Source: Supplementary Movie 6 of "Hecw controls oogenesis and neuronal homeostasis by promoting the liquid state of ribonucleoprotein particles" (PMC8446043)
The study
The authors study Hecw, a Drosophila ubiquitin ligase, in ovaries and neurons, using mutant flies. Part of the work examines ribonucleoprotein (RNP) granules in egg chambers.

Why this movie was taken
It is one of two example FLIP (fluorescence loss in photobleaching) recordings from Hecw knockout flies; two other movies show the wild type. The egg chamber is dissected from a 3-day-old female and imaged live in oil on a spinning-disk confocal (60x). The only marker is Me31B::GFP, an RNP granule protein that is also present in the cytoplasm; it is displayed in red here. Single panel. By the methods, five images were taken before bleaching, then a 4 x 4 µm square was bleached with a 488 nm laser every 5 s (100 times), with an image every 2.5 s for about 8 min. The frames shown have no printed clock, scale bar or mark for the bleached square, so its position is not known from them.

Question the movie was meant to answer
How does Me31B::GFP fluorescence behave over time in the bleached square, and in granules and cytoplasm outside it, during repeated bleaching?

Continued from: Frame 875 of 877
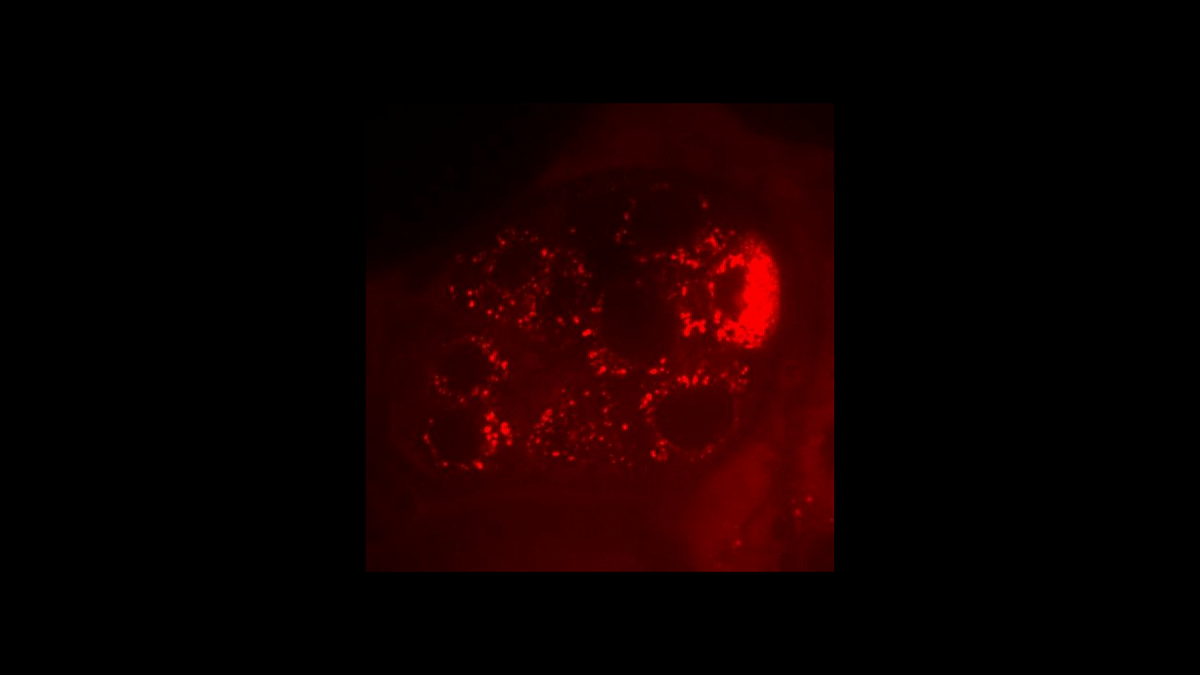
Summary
The egg chamber's nurse cells supply RNPs to an oocyte that is already far richer in Me31B. Me31B occupies two pools, granules clustered around nuclei and a dim cytosolic pool. The movie holds about 205 evenly spaced images, so it spans about 8.5 min. Five images precede bleaching. At about 13 s (frames 21 to 23) a granule anterior to the central nucleus disappears within one image and its surroundings go dark for good, so this is almost certainly the bleached square. Cytosol around the square then dims: by about a quarter at 1.6 min (frame 169) and about 40% at the end, before allowing for haze. Granules nearest the square follow later, keeping about 85% of their signal at 1.6 min, 65% at 2.7 min (281), half at 4.9 min (503) and about 30% at the end (875). Granules elsewhere and the oocyte show no net loss. Granules rearrange locally but do not stream.

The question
The square loses its signal at once and does not recover. Nearby cytosol darkens progressively, so soluble Me31B is mobile. Granules outside the square lose signal too, but only where the cytosol is depleted, after a delay, and less the farther they lie from the square. This supports slow or partial exchange rather than permanent retention. Undimmed distant regions argue against bleaching by imaging light; focus shifts and stray bleaching light still prevent a firm rate. Distant granules were hardly exposed to depleted cytosol, so they test exchange poorly. In the paper's other FLIP movies, wild-type granules beside the square (Movies 4 and 5) dim sooner: about 60% of their signal remains at 2 min, against about 85 to 95% in the two knockout movies, and 5 to 15% at the end against 30 to 45%. This suggests slower exchange without Hecw. It is only two movies per genotype, the wild-type chambers have brighter cytosol and their cells drain differently, and the gap shrinks when the dimmest signal is counted as granules.

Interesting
1. Perinuclear granules are lopsided. Around the two most anterior nurse-cell nuclei, the side facing the cyst interior carries about four to ten times more granule signal than the outer side in most frames. They might gather along microtubules leading toward ring canals. I am fairly sure of the pattern, but not of the cause. Z-stacks with ring-canal and microtubule markers, with and without colchicine, would test it.

2. Granules touch without visibly rounding into one. Between the central nucleus and oocyte, separate granules become an irregular, branched cluster by frame 281 that persists to 875, and the large granule beyond that nucleus stretches, then breaks into spots. They may be viscous or gel-like, or merely overlapping. In mature oocytes, Me31B forms viscous P bodies in an arrested state (PMC8555633), whereas the paper's Movie 3 is labelled as showing fusion in wild-type chambers. Confidence is low. Fast 3D imaging and half-granule bleaching, compared with wild type, would help.

3. Granules near the square have unequal fates: the dorsal cluster dims from the start, a bright granule on the anterior side holds for about 4 min and then loses about 40%, and others persist. This could mean different exchange rates, or separation by nurse-cell membranes. Confidence is low to moderate. Tracking granules in 3D with a membrane marker, then measuring loss against size and distance within one cell, would separate these.

